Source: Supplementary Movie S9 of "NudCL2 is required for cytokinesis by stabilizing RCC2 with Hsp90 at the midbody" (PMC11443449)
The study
The authors study the proteins NudCL2, Hsp90 and RCC2 in cultured mammalian cells. They remove or inhibit them by gene knockout, siRNA, drugs or rapid induced degradation, and follow dividing cells by live imaging and staining.

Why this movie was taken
It is one of three movies (S9-S11) of cells transfected with a control siRNA or one of two siRNAs against RCC2. The file carries no treatment label; from the order, S9 is most likely the control siRNA, but this is not confirmed. The cells are most likely HEK-293, the line named for this siRNA experiment. Single panel, grey-scale DIC (transmitted light), with no fluorescent marker visible in the frames supplied. Imaged with a 40x oil objective at 37°C; the methods give z-series every 5 min. A clock at top left is only partly legible in the last frame; in the paper's similar series, 00:00 (hours:min) is the first frame with separating sister chromatids. No scale bar is visible.

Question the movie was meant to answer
How does division proceed in a cell given this siRNA, and what becomes of the two daughters and the connection between them?

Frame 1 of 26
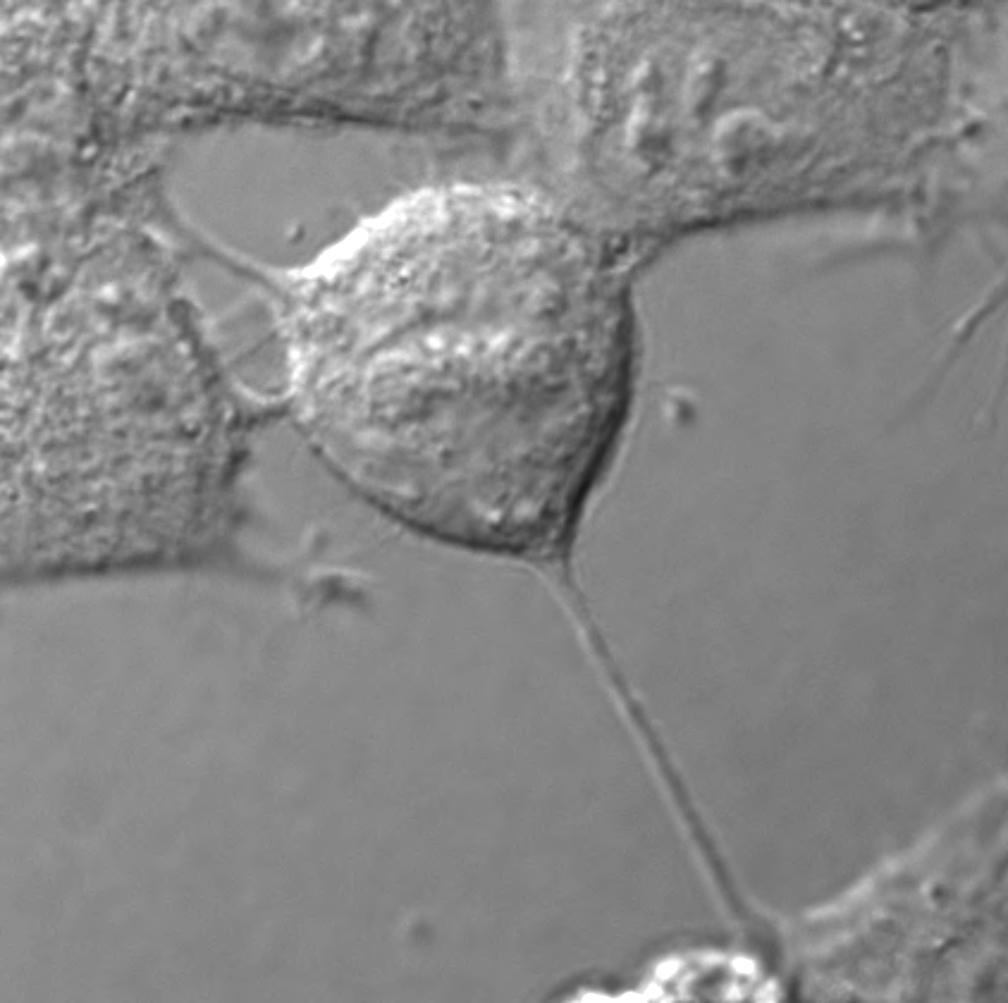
The central cell is in mitosis, probably at metaphase or the very start of anaphase. It has rounded up into a thick body while its interphase neighbours stay flat, as expected when a dividing cell loosens its adhesions and its actomyosin cortex stiffens under raised internal pressure. No intact nucleus is evident, and a granular band crosses the cell's middle, probably the chromosomes aligned on the spindle equator. DIC shows refractive-index gradients rather than DNA, so I can't tell whether sister chromatids have begun to part. There is no cleavage furrow yet.

The cell keeps its footing through tethers to its neighbours, including one long, taut process. These are probably retraction fibres or interphase extensions left behind by rounding; the long one should not be mistaken for the bridge this division will make.

In human cells generally, the spindle separates the chromatids, RhoA drives an actomyosin ring at the equator, and the ring closes onto the central spindle. That leaves a midbody-containing bridge, which ESCRT-III cuts, often an hour or more later. The experiment asks whether RCC2 loss disturbs these steps, especially the bridge's fate. This movie is probably the control, though unconfirmed, so it should show how the daughters normally respread and part.

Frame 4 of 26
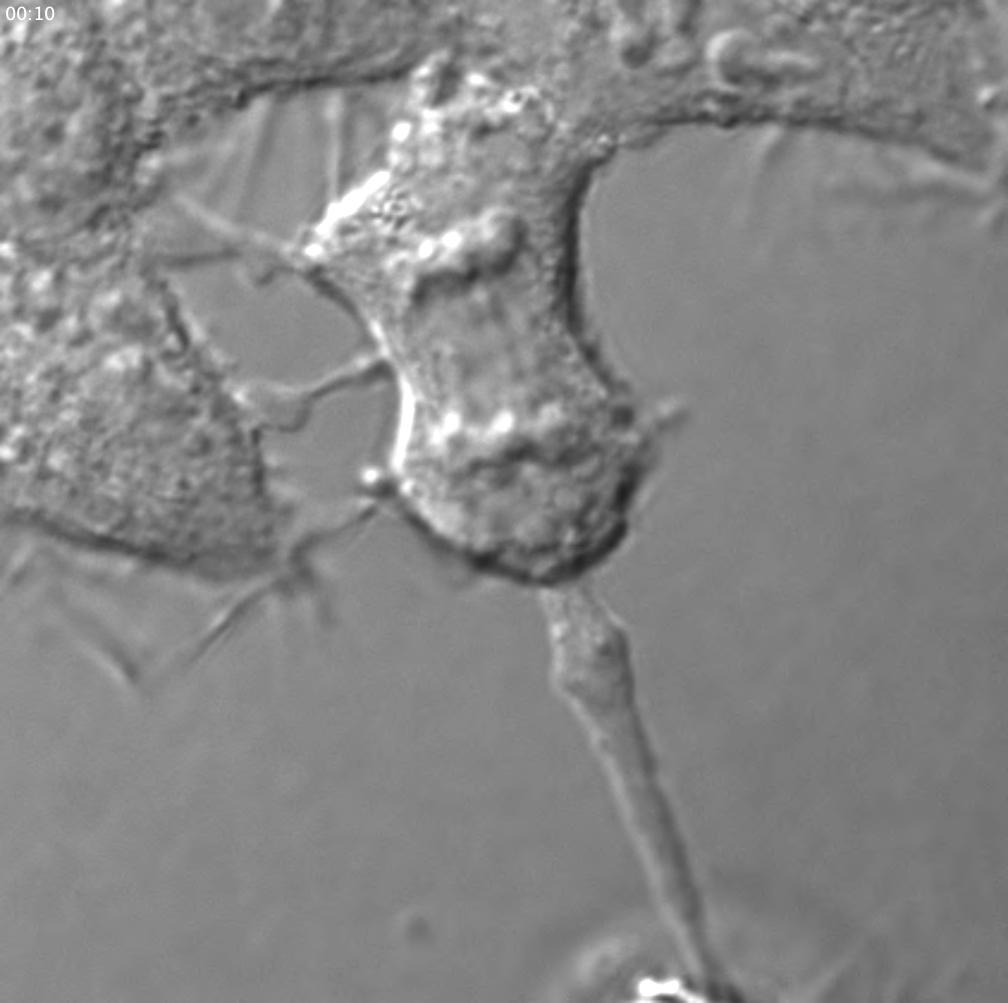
The cell has passed through anaphase and begun cytokinesis. The clock reads 00:00 one frame after the opening, and by then the single band has already split: one mass lies toward the upper pole and a fainter one below, with fine fibres between. Anaphase therefore began before that frame, which supports metaphase for the first view. By 00:05 the masses are compact and distinct, while the cell outline is still nearly unfurrowed. Shape change dominates the next five minutes. By 00:10 the cell has lengthened along the spindle axis and both flanks have drawn in between the masses, forming a broad waist.

That order fits the spindle telling the cortex where to contract: in human cells, midzone microtubules and centralspindlin help activate RhoA at the equator only after anaphase onset. The interzone looks smooth and faintly fibrous, probably packed midzone microtubules, with no chromatin strand resolved across it.

Small blebs at the pole beside the upper neighbour probably vent pressure from equatorial contraction. The old tether has thickened and swollen near the cell, perhaps from cytoplasm squeezed into it. No narrow intercellular bridge exists yet.

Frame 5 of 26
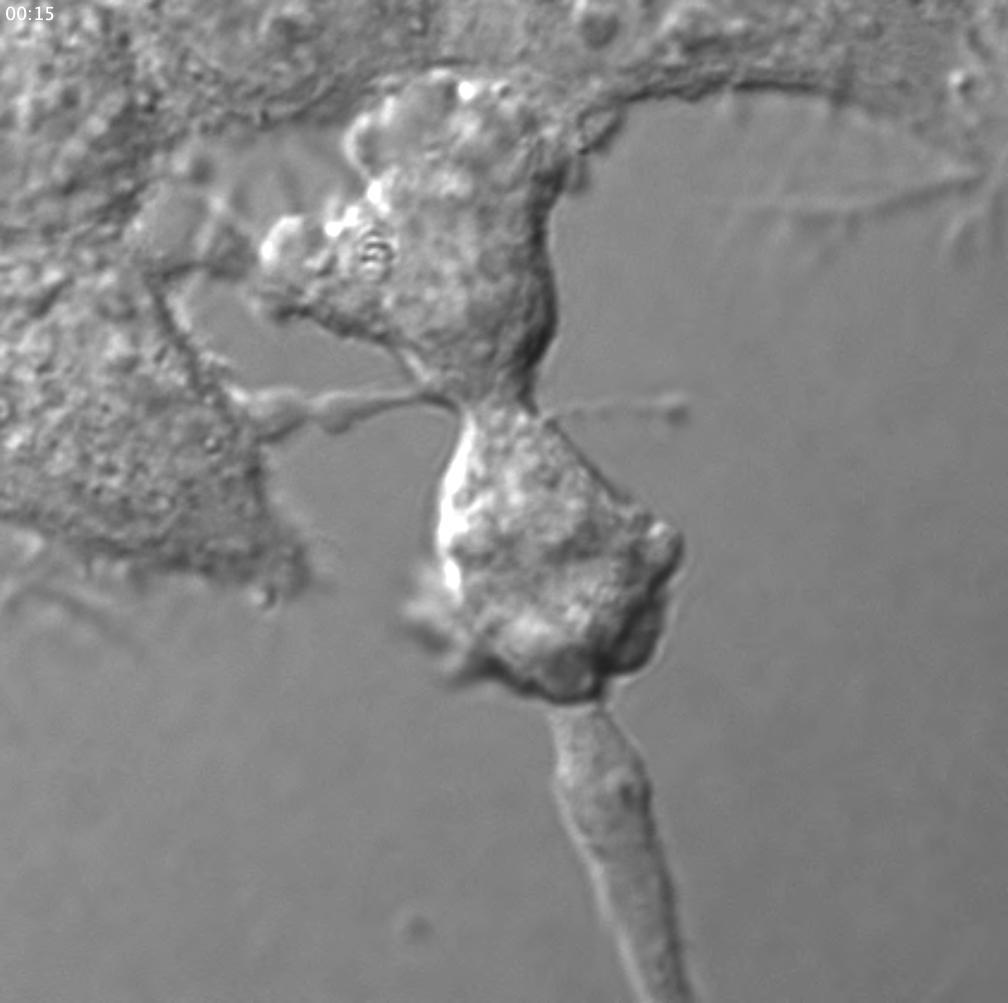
The contractile ring is now closing fast: in five minutes the broad waist has shrunk to a neck about a third as wide, with both flanks drawn in. The midzone microtubules are probably being squeezed into a tight bundle there, but the cytoplasm still looks continuous through the neck, so this is late ingression rather than a mature bridge.

The daughters move apart as the furrow deepens, mainly because the lower one advances along the long tether, whose swelling travels with it. Side tethers now meet the cell at the neck; they are old attachments, not part of the future bridge. A lower tether to the left neighbour is no longer seen, so it has probably let go.

Blebbing has spread to both poles, with large lobes on each daughter. In other cells, polar blebs release pressure and help keep the furrow centred; blebs on both sides fit that balance. The chromatid masses no longer stand out, perhaps through decondensation or a focus shift.

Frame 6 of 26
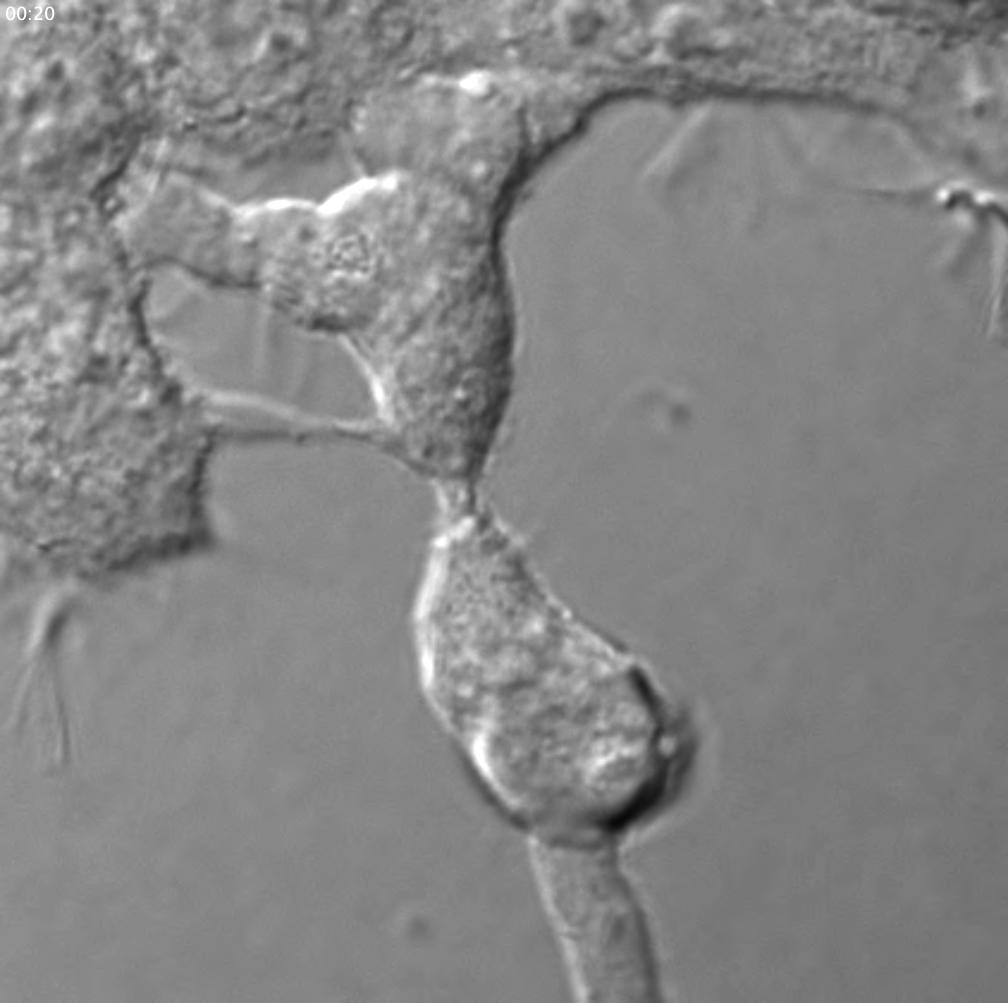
Furrow ingression is nearly finished, and the daughters are now joined by a short stalk rather than a waist. The neck has narrowed to just over half its width at 00:15, and has begun to lengthen as the lower daughter advances further along the long tether. The stalk probably holds the compacted midzone microtubules, with a midbody starting to assemble, but DIC resolves neither. It is an early bridge, with no sign of abscission.

Both daughters have also calmed. Most blebs are gone and their outlines are smooth, apart from a lobe on the lower daughter's flank, so cortical pressure has probably dropped as the ring finishes and the membrane is better anchored to actin. The upper daughter is already respreading, with a broad arm now reaching the left neighbour, probably through renewed adhesion as Cdk1 activity falls.

The left side tether now clearly belongs to the upper daughter, above the neck, while the free-ended one opposite has gone, probably retracted.

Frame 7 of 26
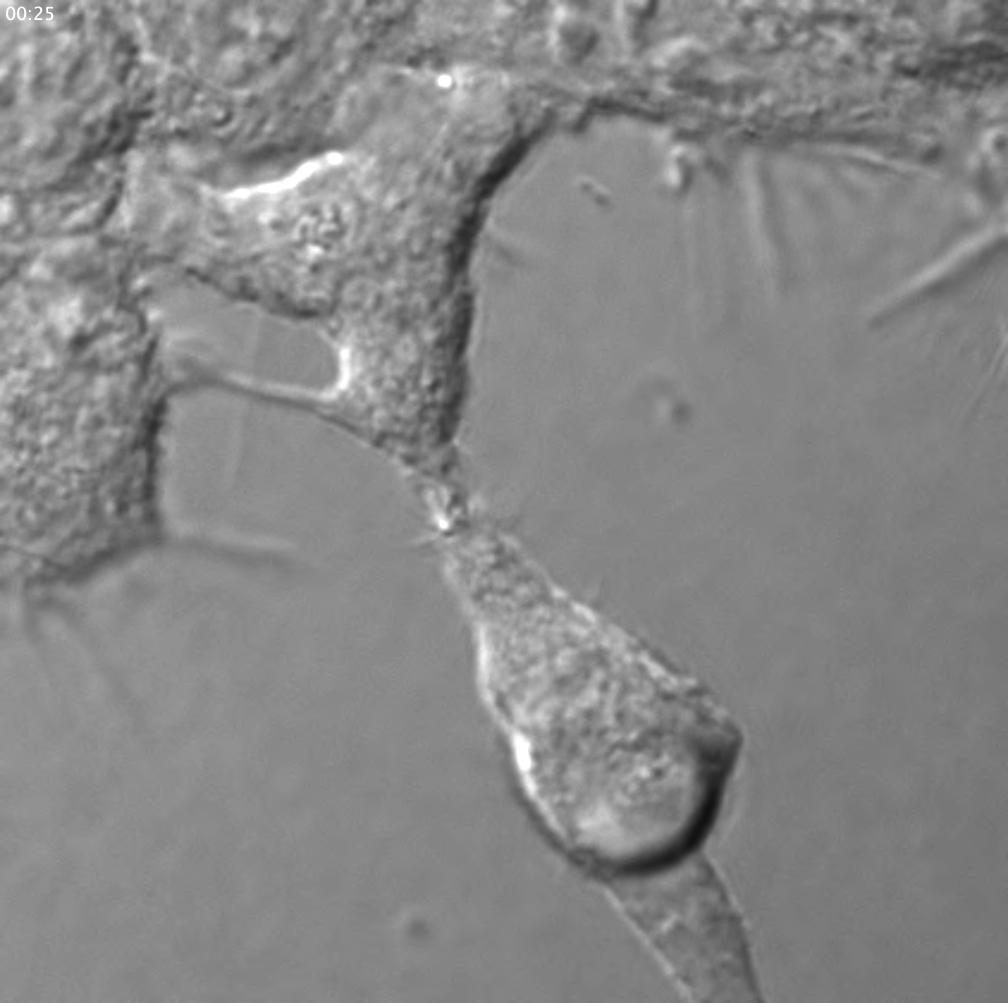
The daughters are shifting from cleavage to respreading, while the bridge between them persists with no sign of abscission. The lower daughter shows this best. Its round shoulder has become a tapered, granular wedge running up to the neck, with fine spikes along its edge, probably filopodia or retraction fibres. Its flank lobe has given way to a pointed corner. The far end beside the long tether is still thick and domed, so flattening has begun on the bridge-facing side. The upper daughter is flatter too, and its arm now blends into the left neighbour. Probably falling Cdk1 activity is letting integrin adhesions and Rac-driven actin rebuild.

The neck is little narrower than at 00:20, so fast ingression seems over. A small refractile spot now sits there, possibly the forming midbody, though a membrane fold would look similar. The lower daughter and its tether have swung away from the left neighbour, while the upper daughter shifts only about as much as the cells around it. Traction by the lower daughter may therefore be starting to load the bridge.

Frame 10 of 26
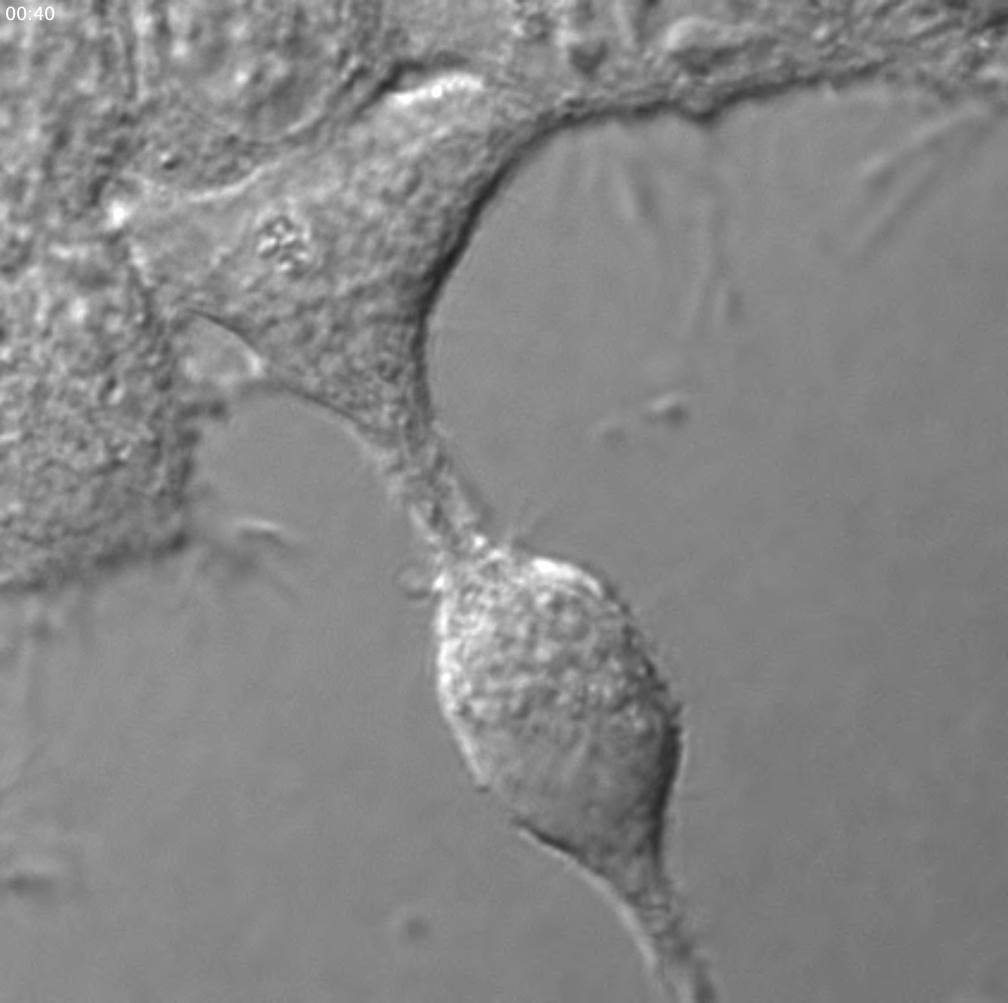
The daughters are respreading unequally, and the bridge stays intact with no sign of abscission at 00:40. The upper daughter flattens among its neighbours. Its lamella fills most of the gap between its arm and the side tether, and its free edge becomes a smooth concave arc, probably actomyosin tension between adhesion sites.

The lower daughter reverses course. By 00:30 its cytoplasm has shifted back toward the bridge, replacing the wedge with a rounded shoulder, and its domed far end now tapers into a thinner tether. The 00:35 image repeats the 00:30 one, so the steps between 00:30 and 00:40 are not recorded. The wedge I read as early flattening was mostly transient. With few neighbours to grip, this daughter probably lacks traction and its cortex still contracts. By 00:40 granules crowd its bridge-side half, probably organelles, leaving the far half smoother.

The connection lengthens into a granular stalk without thinning further. The refractile spot no longer stands out, weakening my midbody suggestion. Membrane or cytoplasm around the bridge probably hides its core.

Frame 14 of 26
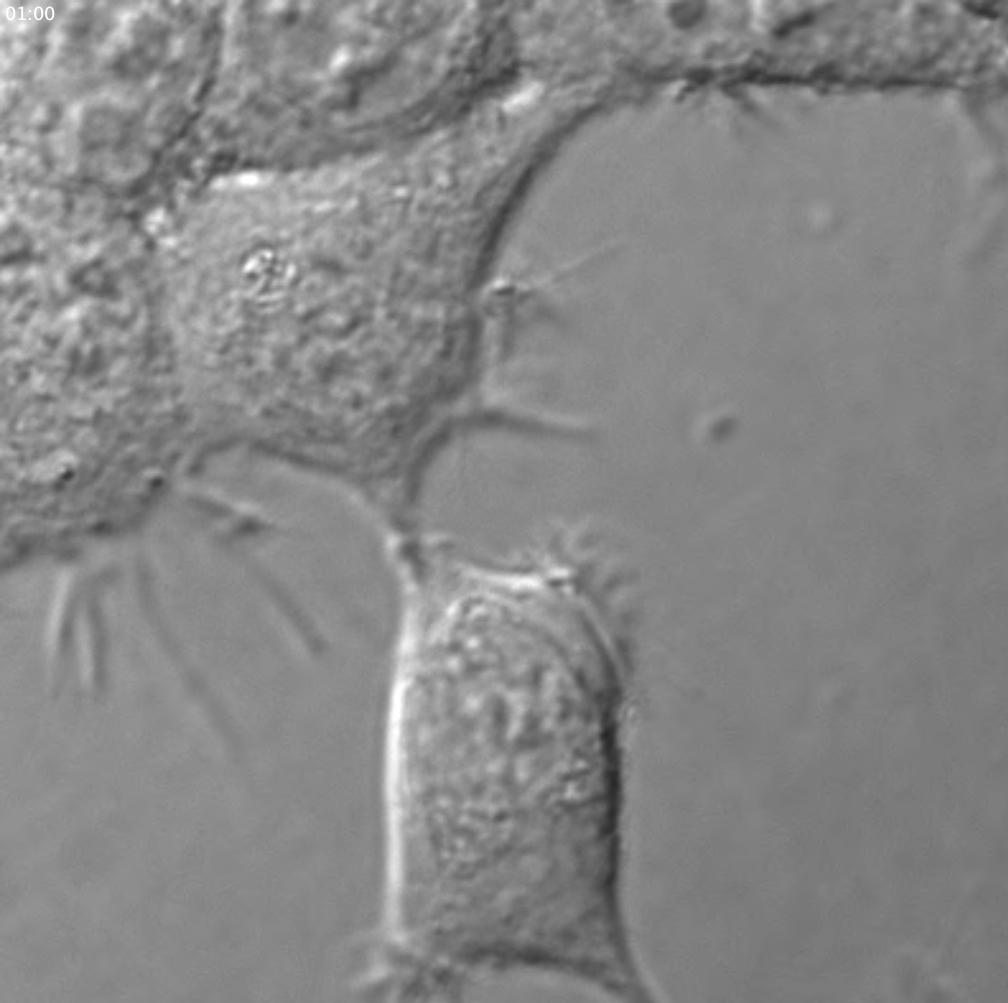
Both daughters now respread strongly, and the bridge between them finally slims, but it is not cut by 01:00. The upper daughter first seals the gap beside the left neighbour, then pushes spikes from its free edge from 00:50, and that edge loses some of its inward curve.

The lower daughter stays spindle-shaped until 00:50, then within ten minutes flattens into a broad, nearly rectangular cell with spiky corners and a fringe beside the bridge. Its shortage of traction was therefore temporary. Integrin adhesions and Rac- and Cdc42-driven actin have probably taken over from mitotic cortical tension. A slightly lower focal plane could exaggerate the spikes.

The stalk narrows to a thin strand by 00:50, probably as cytoplasm drains into the daughters. It then shortens as the spreading cells close the distance, and joins the lower daughter at a corner because that cell widened to one side. A small dark knot there by 01:00 could be the midbody or folded membrane.

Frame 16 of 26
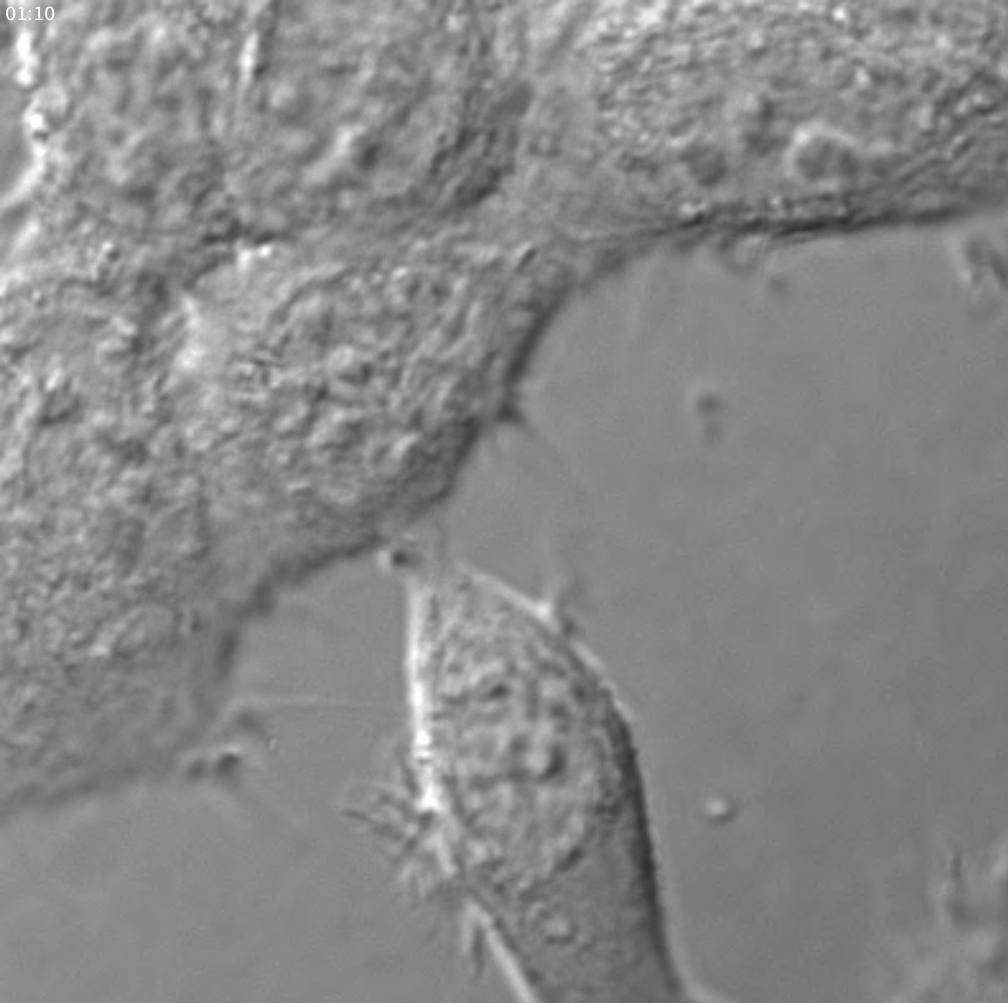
The bridge has almost disappeared between the daughters, but it has not visibly been cut. At 01:05 a short stub still runs from the upper daughter to the small knot. By 01:10 that daughter's edge abuts the knot and the stub is gone, either because the cell spread over it or because cytoplasm refilled and merged it with the cell margin. The knot stays compact beside the lower daughter's corner throughout, which strengthens the midbody reading, though a membrane remnant remains possible. DIC can't show whether the microtubules or membrane beside it are severed.

The upper daughter and its neighbours advance together, probably pulled by lamellae and coupled by cell contacts. The left neighbour extends over the ground where its spikes lay, and a fine fibre now reaches toward the lower daughter.

The lower daughter loses its broad, fringed corner within five minutes, then elongates away from the bridge. Its boxy spreading was thus partly transient, and it is probably polarising. An oval region with dark spots is probably its re-formed nucleus with nucleoli.

